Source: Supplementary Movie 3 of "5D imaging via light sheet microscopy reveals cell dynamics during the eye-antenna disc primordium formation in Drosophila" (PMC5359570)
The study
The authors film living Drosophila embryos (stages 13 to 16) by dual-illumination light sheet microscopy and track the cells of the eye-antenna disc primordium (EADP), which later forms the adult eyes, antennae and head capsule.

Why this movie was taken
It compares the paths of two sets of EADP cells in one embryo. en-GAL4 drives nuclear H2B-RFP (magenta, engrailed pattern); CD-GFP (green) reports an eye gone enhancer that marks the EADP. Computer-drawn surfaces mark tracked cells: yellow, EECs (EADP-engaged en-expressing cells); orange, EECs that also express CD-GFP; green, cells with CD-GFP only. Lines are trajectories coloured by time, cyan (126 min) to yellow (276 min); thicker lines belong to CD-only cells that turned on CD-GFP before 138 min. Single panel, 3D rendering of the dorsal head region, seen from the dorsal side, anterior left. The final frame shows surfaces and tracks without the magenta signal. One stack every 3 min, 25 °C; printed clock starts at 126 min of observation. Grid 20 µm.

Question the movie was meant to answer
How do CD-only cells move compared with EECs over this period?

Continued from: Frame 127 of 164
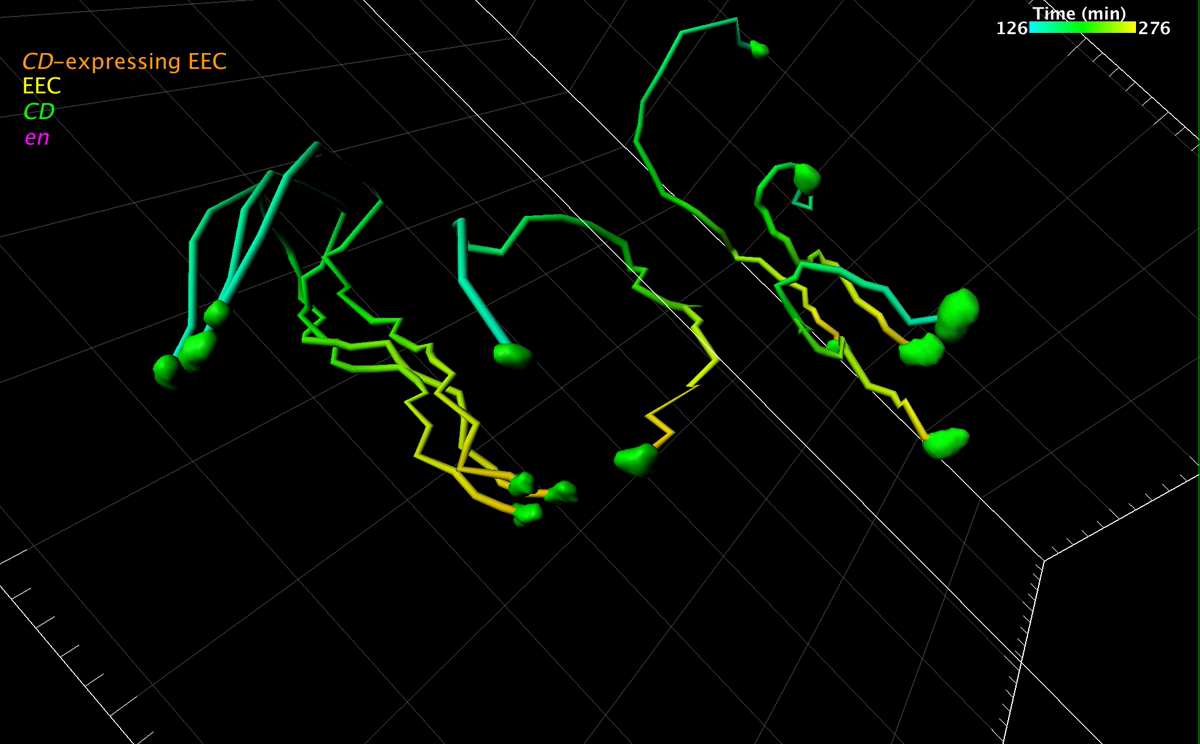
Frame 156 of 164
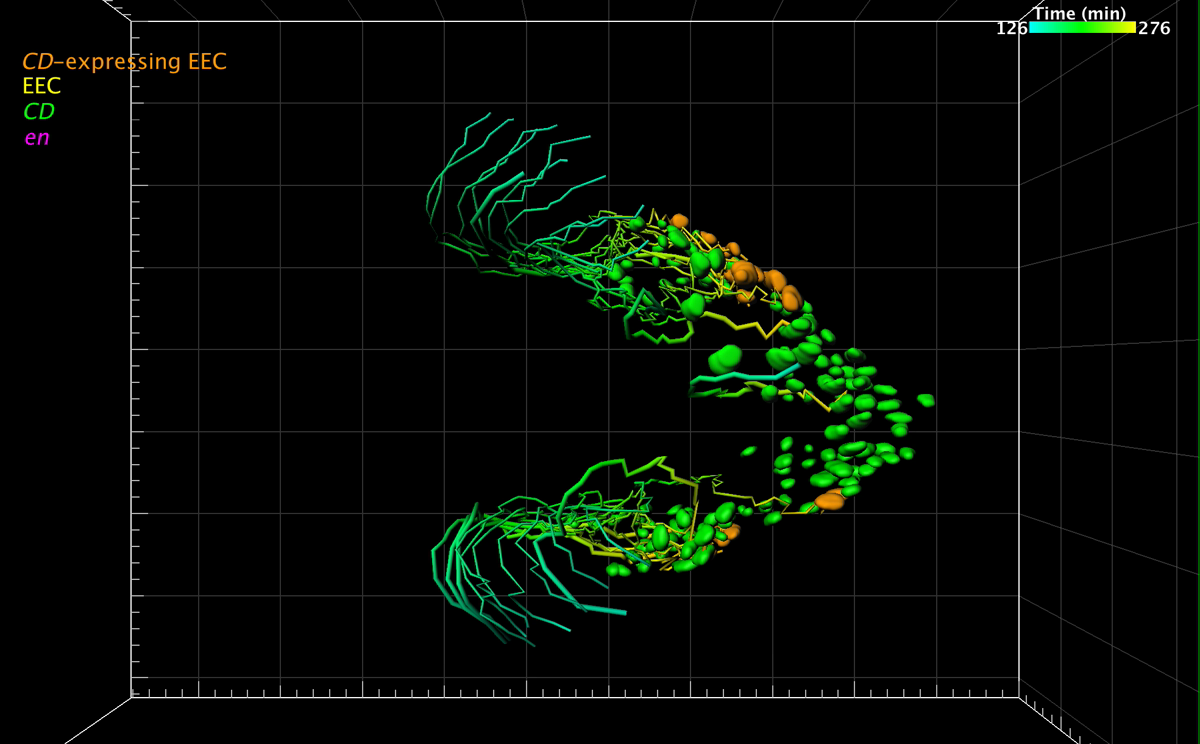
No development occurs here: the tracks still cover 126-276 min, and the view returns to dorsal with the complete EADP restored. The early CD-only cells now answer the question best. In one half, the three keep their lateral-to-medial order, yet converge: the lateral cell ends about 55 µm behind its start, the middle one nearly 40 µm and the lone medial one only about 12 µm. They were first followed at 132, 138 and 126 min, so these totals exaggerate the gradient, but from 138 min onward it persists at roughly 60, 40 and 20 µm. That gradient fits one tissue turning under and compacting toward a slow tail, with EECs taking the long lateral route.

Final position reflects this. CD-expressing EECs lie mainly along the lateral arms, apart from the trailing pair farther back, while CD-only cells dominate the medial rear band. Most of that band carries no tracks, so local enhancer activation is likely but not proven.

The fourth cell's outward shift includes one step of roughly 10 µm, little longer than other cells' steps, so swap and rearrangement both remain possible.

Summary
The EADP behaves like a bilateral tissue that head involution rolls inward and gathers, while an eye gone enhancer progressively switches on within it. At 126 min, oblique EEC rows flank the dorsal head and CD expression is sparse. Between about 138 and 162 min the dorsal ridge sweeps forward over the EECs, while the rows and most tracked early lateral CD-only cells move forward and toward the midline around a bend; the authors' Supplementary Movie 2 of this embryo marks the EECs as completely invaginated at 162 min. By about 186 min the cells have reversed, and they slip backward as en-labelled surface ectoderm (T1 and later stripes) slides forward over them. The tracks' two levels support a turn in depth. The last visible CD-negative EEC disappears between 228 and 234 min, and CD-only cells fill the rear and midline, probably through new enhancer activity, though delayed detection could contribute. The retreat slows unevenly at about 210–228 min and speeds up again by 240 min. By 276 min the halves form a continuous arc in projection: EECs lie mainly along the lateral arms and CD-only cells dominate the medial rear. Later frames replay finished tracks from new angles.

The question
CD-only cells share the EECs' forward-then-backward reversal, which supports a common invagination, but their routes depend on where they start. Those starting laterally make the same inward hook and return beside EECs. The lone medial cell skips the hook, moving about 25 µm forward and nearly 40 µm back. In that half, backward displacement from 138 min falls from about 60 µm laterally to 40 µm and then 20 µm medially, as expected if one deforming tissue carries both populations. The movie answers this clearly for the tracked early CD-only cells (frames 45, 113, 127, 156), but only partly overall: some early and all later CD-only cells have no full tracks, only one embryo is shown, and co-movement does not prove coupling.

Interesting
First, the backward movement slackens at about 210–228 min, soon after the foremost en band stops at the front of the head (about 204 min at the midline). Cells slow at different times: the lone cell waits until 228 min while a lateral CD-only cell keeps moving. A fold edge reaching its limit might briefly change the load on the deeper sheet. Confidence is moderate for the slowing and low for the link; faster imaging with a myosin reporter and local laser cuts could test it.

Second, the hindmost CD-only cells barely move at the end while the rest converges on them. An attachment could anchor this tail, concentrating cells there. Confidence is moderate for the slow tail and low for an anchor. Membrane and adhesion imaging, then cutting behind the tail, could test this; MS2 transcription imaging would separate new enhancer activity from cell arrival.

Third, in one half, two EECs end about 25 µm behind their companions, among CD-only cells. They were already the rearmost EECs of their file, and most of the gap opened after 252 min, when they moved about twice as far as the others. Local shear or cell exchange may have displaced them; Supplementary Movie 5 shows CD-only cells intermixing with EECs in this embryo. Confidence is high for the separation and low for its cause. Photoconverting them, following lineage and checking more embryos would tell.

